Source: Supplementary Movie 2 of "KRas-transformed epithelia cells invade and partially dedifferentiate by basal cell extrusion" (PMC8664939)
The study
The authors use the transparent epidermis of living zebrafish embryos as a model of a simple epithelium. They express the oncogene KRasV12, or the control membrane marker EGFP-CAAX, in scattered cells of the outer layer (periderm) from the krt4 promoter, and follow those cells by live imaging.

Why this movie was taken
It belongs to a set of three (Movies 1-3) that goes with the first description of how cells in the outer layer behave. The matching figure uses embryos whose periderm carries Lifeact-EGFP, which labels filamentous actin, with mosaic EGFP-CAAX or EGFP tethered to KRasV12. Both labels are therefore green and may overlap. This file is one green panel with no printed label, clock or scale bar; which of the two constructs it shows is not certain. Embryos were anaesthetised and imaged by confocal microscopy, generally every 3-7 min; the exact interval here is not given. It has 11 frames.

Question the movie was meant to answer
How do individual cells of the outer layer and their neighbours change in shape, position and green signal over time?

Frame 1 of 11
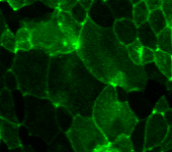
The periderm is a sheet of flat, tightly joined cells that seals the zebrafish embryo from the water, lying over a layer of basal epidermal cells. Each cell carries a cortical actomyosin network coupled through adherens junctions to its neighbours, so tension at one border is balanced across the sheet, and a cell can shrink, spread or leave only if those around it adjust. The experiment asks whether individual cells, some perhaps carrying KRasV12, keep their shape and place in this network. Lifeact-EGFP and the membrane-tethered EGFP cannot be separated here, so brightness alone identifies neither F-actin nor a transformed cell.

At the start the sheet looks continuous, with thin labelled borders meeting at vertices, but its cells are very unequal: broad, dim cells in the middle lie beside clusters of much smaller polygonal ones. Dark areas between them are probably low-expressing cells rather than gaps. Signal concentrates at several vertices, including both ends of the large central cell's long curved border, where a diffuse patch also extends into that cell. This could be actin gathered at points of high tension, or folded or overlapping membrane. A single frame cannot show whether any cell is contracting, spreading or leaving.

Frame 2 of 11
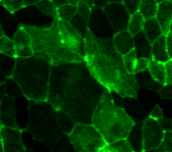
The large central periderm cell is contracting and drawing the surrounding sheet inward: its area falls by about a quarter, and its long curved border shortens by nearly as much. Labelled signal, earlier concentrated at that border's two ends, now forms a thick band along it and has risen across the cell. F-actin gathering in the cortex, with myosin pulling on it, probably drives this. But the cell's summed signal rises only about 15%, so crowding of existing label into a smaller area could explain most of the brightening.

The cell below, which meets it at the lower vertex, loses about a fifth of its own area, so it may be contracting too. The junctions hold. Beyond a general drift of the field, the small cells on the far side move toward the central cell, while the cell at the opposite end stretches as their shared vertex is pulled in. The bright patch that lay at that vertex does not travel with it; it stays behind, nearly as bright, so it was probably not junctional actin. Nothing yet shows whether this is a brief pulse, lasting constriction or the start of extrusion, or whether either cell carries KRasV12.

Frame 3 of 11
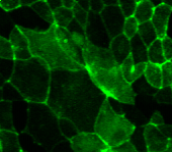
The central periderm cell keeps contracting, but more slowly: it loses a further sixth or so of its area, and its curved border shortens by roughly a tenth, compared with about a quarter before. The labelled band along it narrows and brightens, especially toward the lower vertex, while the signal across the rest of the cell rises little. If the band is F-actin, its filaments are probably being compacted into a cable by myosin; membrane bunching along the shortening border would look similar.

The neighbours still yield without visible gaps. Allowing for drift, the border's upper end moves toward its lower end, drawing out the adjoining cell. The patch once at that vertex is now a dimmer, rounded body lying outside that cell's outline, over or under a dim cell beside it; it may be a deeper cell or a shed fragment. The small cells on the opposite side also move closer to the band. The cell below tapers to a sharper point at the shared vertex, consistent with tension there, and again loses area, by about a tenth. Shrinkage of both cells over two intervals argues against a momentary twitch, but each remains broad, with no sign of extrusion.

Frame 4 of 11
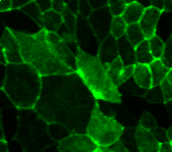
The central periderm cell is still contracting as a whole: it loses about a quarter of its area, narrowing across and along its length, while its banded edge straightens but shortens only slightly. Signal rises over its previously dim upper part and is now fairly even across the surface, and the band's lower end thickens into a compact patch at the vertex. A surface actin network contracting together with a junctional cable could explain the shrinkage. The cell's summed signal does not rise, so the same label crowded into a smaller area is enough to explain the overall brightening.

The cell below shrinks in step, also by about a quarter, as its apex is drawn into a thin neck. It has now lost nearly half its starting area, too much for simple stretching by its neighbour, so it is probably contracting on its own account. The sheet bears the load without visible gaps: the stretched cell's border leading to the upper vertex lengthens slightly and straightens, as if taut. The rounded body beside that cell dims. Three intervals of shrinkage suggest sustained constriction in two cells, but both still have a broad surface, so extrusion is not shown.

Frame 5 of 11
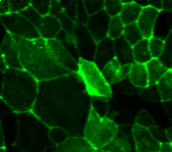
The central cell's constriction speeds up and draws in its whole perimeter: its visible area falls by about two-fifths, mostly along its length as both tapered ends pull in. Its ragged opposite side becomes a straight, bright rim, while the original band thickens into a wedge at the lower vertex. Tension has probably spread to a cable around much of the cell, with surface actomyosin contracting inside it. Crowded label could account for most of the brightening.

The dim cells follow the retreating edges without an obvious gap. The cell below shrinks by a further tenth and is left attached by only a faint strand, either its stretched neck or a new border between the dim cells flanking it. Faint signal just outside the shrinking cell could be its deeper part or neighbouring membrane reaching under it. Extrusion is now more plausible, but height is unseen.

A separate change begins beside the stretched neighbour. An almost unlabelled cell bordering it, steady until now, suddenly gains several-fold signal across its interior while other dark cells stay dark. Label is probably passing in from the brighter cell, as when two cells begin to fuse; one cell sliding over the other is the alternative.

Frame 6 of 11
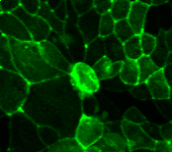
The central cell has gone from an angular, stretched polygon to a compact oval, so its own cortical tension now seems to outweigh the pull of its neighbours. Its long axis shortens by about a fifth but its area hardly changes: this is mainly rounding. Strong signal along the old band and new irregular ridges inside the rim suggest a contracting surface actomyosin network, or apical membrane buckling into folds.

A dim skirt beneath and beside the oval still links it to the sheet; this may be its deeper, attached part or neighbours reaching under it. The cell on the stretched side keeps its taut border to it, now slightly longer. The cell below loses its pointed neck and rounds while shrinking further, by roughly a tenth to a fifth, so it is following the central cell rather than relaxing back. The strand between them lengthens and is seen to be one side of a small dim cell caught between the two, which favours a new border between that cell and the large dim neighbour: a neighbour exchange. Beside the stretched cell, the newly labelled cell brightens a little more across a still sharp border. Rounding strengthens the case for extrusion, though height remains unseen.

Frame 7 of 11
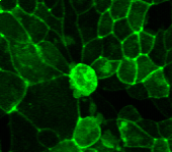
The central cell holds its reduced area and is completing its rounding: the oval's short axis widens while its long axis shortens slightly, leaving a nearly circular outline. The thick band inherited from the old border breaks up into a coarse mesh of ridges across the surface. Tension is therefore probably no longer concentrated on one side, but spread through a contractile surface cortex; folds of excess apical membrane would look similar.

Part of the dim skirt at its lower end is now a smooth, rounded lobe. This could be a bleb, pushed out by internal pressure where membrane has come loose from the cortex, or a deeper part of the cell coming into focus. One lobe does not establish apoptosis.

The strand below persists, supporting a border between the flanking cells. The cell beneath, now under half its starting area, rounds further, its corners smoothing, and small dim bodies lie against its flank; they may be blebs or shed fragments. The stretched neighbour's borders still converge on the rounded central cell, so it remains apparently attached. That neighbour's border with the newly labelled cell thins into streaks, which fits membranes breaking down as two cells fuse. Rounding without further shrinkage fits a cell being squeezed out of the sheet, but detachment is not visible.

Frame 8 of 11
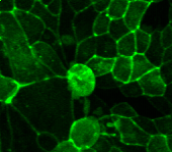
A second cell, at the far end of the stretched neighbour, now seems to start the kind of contraction the central cell began with. Beyond the drift of the field, its free border shortens by roughly a third and signal rises along that border and swells at its lower vertex. Actomyosin tightening would explain this, with membrane crowding as the alternative. One interval cannot separate a pulse from lasting constriction.

The central cell holds its area. Its ridges blur into a more diffuse surface and its lower lobe merges with the skirt, giving no sign of progressive blebbing. The stretched cell's tip withdraws from it, leaving a lengthening border between the two cells that flanked the tip. The rounded cell is therefore losing a neighbour, apparently without a gap opening.

The border between the stretched cell and the newly labelled cell is no longer a distinct line, and their signals are close to even. Fusion is likely: around Drosophila wounds, label mixing between epithelial cells precedes loss of their border (PMC13597085).

The cell below is now nearly circular, like the central cell. Two strands run between them, one on each side of the small dim cell that separates them, so both are probably that cell's borders. Detachment remains unseen.

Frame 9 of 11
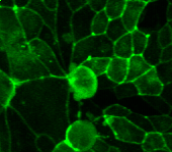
The contraction of the second cell, beside the stretched neighbour, is partly reversing: its free border lengthens by roughly a quarter and the swelling at its lower vertex disperses. That favours a brief actomyosin pulse over the start of lasting constriction, unlike the central cell.

The central cell does not shrink further; its outline is if anything slightly wider, and its surface mesh gives way to a labelled rim around a dimmer middle. Either surface actin is disassembling while cortex remains at the edge, or the cell has domed so that the plane cuts through it. The second would fit extrusion, but depth is unseen. Signal gathers where the taut border meets it, and that border between the flanking cells lengthens further, so the junction still seems to bear load.

The two strands below now differ. One stays continuous; the other thins into beads along the far side of the small dim cell. It is probably that cell's border carrying labelled remnants rather than a tether, since the two rounded cells do not move apart. The lower cell's side process also thins and shortens, and the facing neighbour's knob retracts, suggesting that this cell, too, is losing attachments. The stretched cell and its newly labelled partner now share nearly the same signal, with no line between them.

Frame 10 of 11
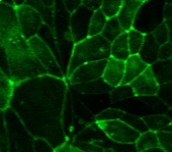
Both rounded cells have left the imaged layer within this one interval, and the neighbours already form an almost closed sheet where they sat. Surrounding borders stay in focus, so a general focus shift is unlikely. Extrusion followed by detachment is the best explanation. Shedding outward into the water is likelier than sinking: both cells rounded into wide bodies and left no labelled knot at the closure point or body of their size beneath it. The direction itself is unseen. No spray of fragments suggests that they burst.

In the central cell's place, adjoining cells taper to a tight convergence, leaving only a narrow dark cleft, either an unfinished seal or the thin waist of a dim cell. Closure this complete suggests that neighbours had spread beneath the rounded cell before it detached, as lamellipodia do in another extruding epithelium (PMC7810754). The border drawn in from the far side nearly doubles in signal and the taut border persists, consistent with actomyosin tension at the new junctions; the large dim neighbour's edge along the closure line has not brightened.

The small dim cell that lay between the rounded cells now spans both vacated sites as a narrow spindle. Its far side is the former beaded strand, now a faint line with one bright remnant. Neither departure shows that KRasV12 was present.

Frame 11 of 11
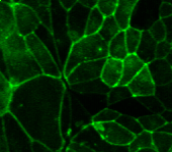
The periderm has kept its repaired arrangement: neither rounded cell returns, and the neighbours still taper to the point where the central cell sat. Beyond drift and slight stretching the borders keep their positions, but the large dim neighbour's change in signal: its edge along the closure line brightens by about a third and its lower outer border by more than half, while borders elsewhere do not. It is probably reinforcing junctional actin as it takes up load. The taut border remains bright and now bends more sharply where a side border joins it, so the meeting point probably still carries tension.

The dark cleft persists and looks slightly clearer, so closure is not demonstrably complete; dim cells taper into it from both sides, and it could equally be the thin waist of one of them.

The second cell, beside the stretched neighbour, keeps its border length, supporting a transient pulse. The stretched cell and its newly labelled partner remain without a visible border. Elsewhere, a bright spot on one border breaks into small puncta, perhaps local actin or membrane turnover.

Overall, two cells shrank, rounded and left while the sheet stayed essentially continuous, as expected for extrusion, and two neighbours probably fused. Direction, cell fate and KRasV12 expression remain undetermined.

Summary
The periderm is a continuous epithelium whose cells pull on one another through junction-linked actomyosin, so a cell can leave without breaching the barrier only if its neighbours close in. At frame 1 the central cell and the cell below it are broad and spread. From frames 2 to 4 both contract in parallel, each losing about half its area, with the central cell's label concentrated along one border. In frame 5 the central cell draws in sharply, to about a quarter of its starting area. It becomes a compact oval in frame 6 and nearly round by frame 7, then keeps roughly that size through frame 9. The cell below, drawn into a neck at frame 4, separates from it and is round by frames 8 to 9. Meanwhile an unlabelled cell beside the stretched neighbour fills with label from frame 5, and their border is lost by frame 8. Both rounded cells are gone at frame 10, where neighbours already occupy their places. The arrangement persists at frame 11. The frame interval is not given; at the study's general 3-7 min, the movie would span about 30-70 min. Extrusion and shedding is the likeliest reading.

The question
The movie answers this partly. Shape and position are clear: two cells shrink, round and disappear (frames 1-10), while neighbours stretch, exchange contacts and converge on the vacated sites (frames 4-11). Most other cells stay flat and polygonal, and the large dim neighbour barely changes area during the contraction. Mean signal triples in the central cell as it contracts (frames 1-6), but its summed signal stays roughly constant, so crowding of existing label is sufficient and a net gain of F-actin is not shown; the brightest areas are saturated, and both labels are green. Borders beside the vacated sites brighten in frames 10-11. Depth, direction of exit and cell fate are unseen. With the construct uncertain, the movie cannot show that KRasV12 caused the departures.

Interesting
First, two adjoining cells contract over the same intervals (frames 1-6) and disappear together (frames 9-10). They may share a trigger or be mechanically coupled, or a disturbance may have dislodged two loosened cells. The timing is clear; coupling is a guess. Faster volumetric imaging, and laser removal of one cell early in its contraction, would test it.

Second, an unlabelled cell gains several-fold signal within one interval (frame 5), evens out with its bright neighbour and loses the border between them (frames 7-8), while other dark cells stay dark. Around Drosophila wounds, fusing epithelial cells show this order, label mixing before border loss (PMC13597085). I am fairly confident of the sequence, less that it is fusion rather than one cell sliding over the other, or that the nearby extrusion prompted it. Nuclear and junction markers in other colours, with depth, would decide.

Third, the large dim neighbour's borders brighten after closure (frame 11 against frames 9-10) while reference borders elsewhere do not, so a general display change is unlikely. The repaired junctions may be reinforced under tension, though a small local tilt or focus change remains possible. Junctional myosin and recoil after laser cuts would test this.

